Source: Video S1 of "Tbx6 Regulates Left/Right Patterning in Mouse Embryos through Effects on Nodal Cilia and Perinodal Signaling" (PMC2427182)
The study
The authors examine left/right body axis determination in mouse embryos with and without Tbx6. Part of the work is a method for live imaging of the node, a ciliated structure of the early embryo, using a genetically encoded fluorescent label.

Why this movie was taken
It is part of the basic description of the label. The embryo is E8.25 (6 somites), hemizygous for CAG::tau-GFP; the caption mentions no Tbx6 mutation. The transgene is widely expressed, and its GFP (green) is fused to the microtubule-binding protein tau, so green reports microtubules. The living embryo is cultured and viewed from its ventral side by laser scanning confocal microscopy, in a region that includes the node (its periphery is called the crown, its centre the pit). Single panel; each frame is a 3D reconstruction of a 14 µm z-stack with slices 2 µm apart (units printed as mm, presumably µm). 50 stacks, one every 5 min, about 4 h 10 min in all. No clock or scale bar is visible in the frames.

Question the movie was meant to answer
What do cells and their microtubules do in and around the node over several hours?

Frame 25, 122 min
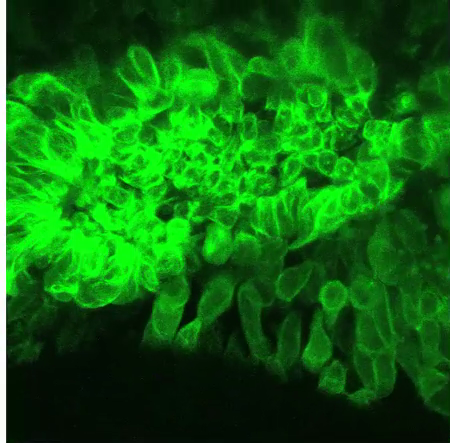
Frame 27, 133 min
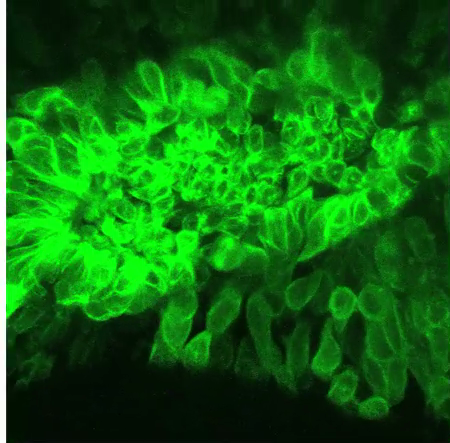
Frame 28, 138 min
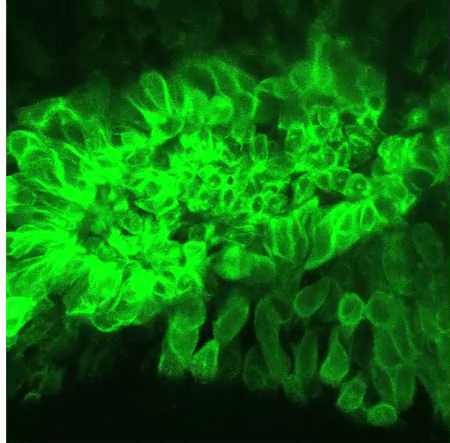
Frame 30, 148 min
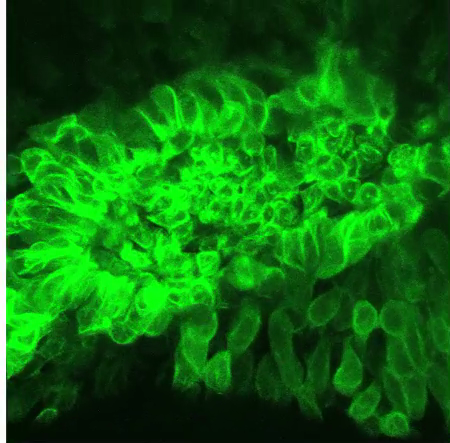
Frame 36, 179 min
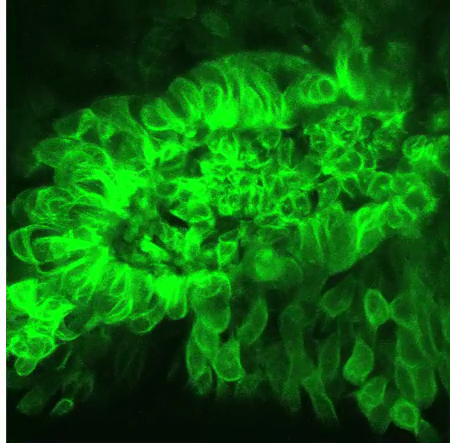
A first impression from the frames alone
A crown cell enters mitosis, loses its spindle without visible cleavage, and a rounded cell remains at its site to the end. Seen: label fills the nuclear area at 117 min, two spindle poles are present at 122 min and recognisable to about 168 min, then the spindle blurs. From about 199 to 250 min a rounded profile at that site has label curving around a darker area. No furrow or daughter pair is resolved, and the profile does not become columnar, although the first dividing crown cell settled back within about 30 min of furrowing. Inference: mitotic slippage or failed cytokinesis (a tetraploid crown cell), a division along the viewing axis, or a very long arrest caused by tau-GFP or light. Replacement by a neighbouring cell cannot be excluded.

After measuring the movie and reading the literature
A slow cell division beside the mouse node
One of three dividing cells timed in a film of a mouse node stayed in division nearly twice as long as the other two and was still round at the end, but the flattened film cannot show whether it split in two.

Whether this cell split in two cannot be decided from the movie: each frame is a 14 um projection without a DNA or membrane label, and the two other movies are single z-stacks. What can be tested is its timing.

The cell is real. At the mesoderm-facing crown beside the pit, a cell with a dark nuclear area fills with label at 117 min and has two spindle poles at 122 min. The poles can be found until 189-194 min, later than the reader's 168 min. Mitosis therefore lasted at least 77 min. Two other divisions in the same movie took about 46 min (first crown cell) and 41-46 min (the paraxial mesoderm cell printed in Fig 7D-G). So 1 of 3 timed divisions is markedly long. A rounded profile, overlapping from frame to frame, remains to 250 min.

How mitosis ended is less clear. At 199 min a ring-like profile appears above a now crescent-shaped cell, in line with the former spindle. It cannot be matched in the frame before, and persists for four to five frames. This looks like a daughter pair, so 'no daughter pair' may be wrong. But my further tests did not support it. The waist between the two profiles exists at brightness thresholds 110 and 130, but dim signal fills it at 90. A bright streak at the waist is as bright as the mesoderm midbody, yet 17-45% of random places in the node are as bright, so I no longer count it as evidence. The upper profile then fades and could be an overlying pit cell.

I give late or incomplete cleavage 0.4 and slippage or failed cytokinesis 0.3. Division along the viewing axis is unlikely, 0.1, because the poles stay 17-23 px apart in the image plane until the spindle goes, though a late tilt is possible.

The cause of the delay is untested. Strong blue light lengthens mitosis in cultured human cells, and the last of the three mitoses to start was the slowest, but three cells and no dose control cannot show it. Slippage is known at about 1% of mouse blastocyst divisions.

The paper says only that several crown cells divide. Fig 7 shows the mesoderm division and not this cell; Figs 6 and 8 concern cilia. What is left as new is one long mitosis in one crown cell, of low interest until the raw slices of f38-f47 are examined.

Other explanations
Mitotic slippage or failed cytokinesis (tetraploid cell): FOR, long bipolar arrest, gradual fading, one dominant rounded cell with one dark area, no certain furrow. AGAINST, the second profile at f40-44; no DNA label and no binucleate profile seen. About 0.3.
Division along the viewing axis: FOR, the cell (about 16 um, inferred scale) is as thick as the 14 um stack, so a daughter could lie outside. AGAINST, pole separation stays 17-23 px in the image plane until the spindle is lost; a late tilt is not excluded. About 0.1.
Dying or extruding cell: FOR, beaded bright line, no return to columnar shape. AGAINST, no fragmentation by 250 min. About 0.1.
Replacement by, or overlap with, another cell: FOR, a crescent appears abruptly between f39 and f40. AGAINST, the main outline overlaps from frame to frame. About 0.1.

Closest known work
Nearest: PMC10620154 (opened in passages): strong 488 nm light prolongs mitosis in human RPE1 cells (about 20 to 28.8 min). Same: longer mitosis under imaging. Differs: human cells, dose controlled, smaller delay; here no dose comparison exists. 
PMC7618924 (opened in passages): slippage in 3 of 255 mouse and 2 of 223 human blastocyst divisions, with a DNA label. Same: proposed exit without division. Differs: stage, and evidence far better.
PMC2427182 (source, opened in passages): says crown cells divide.
PMC3704669 (opened in passages): division orientation and illumination damage in gastrulating mouse embryos; no abnormal crown division in passages read.
PMC6553843 (opened in passages): live mitoses in visceral endoderm; no slippage in passages read.
PMC4946878 (search summary only): prolonged mitosis triggers p53-dependent arrest.
Left as new: one long mitosis in one node crown cell. No report of this surfaced in 10 searches, which match titles and abstracts only.

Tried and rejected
Streak as a midbody: rejected as evidence, because 17-45% of node boxes are as bright. Waist width: not robust at threshold 90, and the same kind of measure is weak even on the first crown cell, whose furrow is plain by eye. Area before and after: mask leaks into neighbours. Third spindle maximum near (281,258) in f37-39: weak, multipolarity not claimed. Top-hat in the mesoderm control picked a neighbouring edge in f18-21, so only f23-25 were used. Fig 7H-K as an extra view: resolution too low.

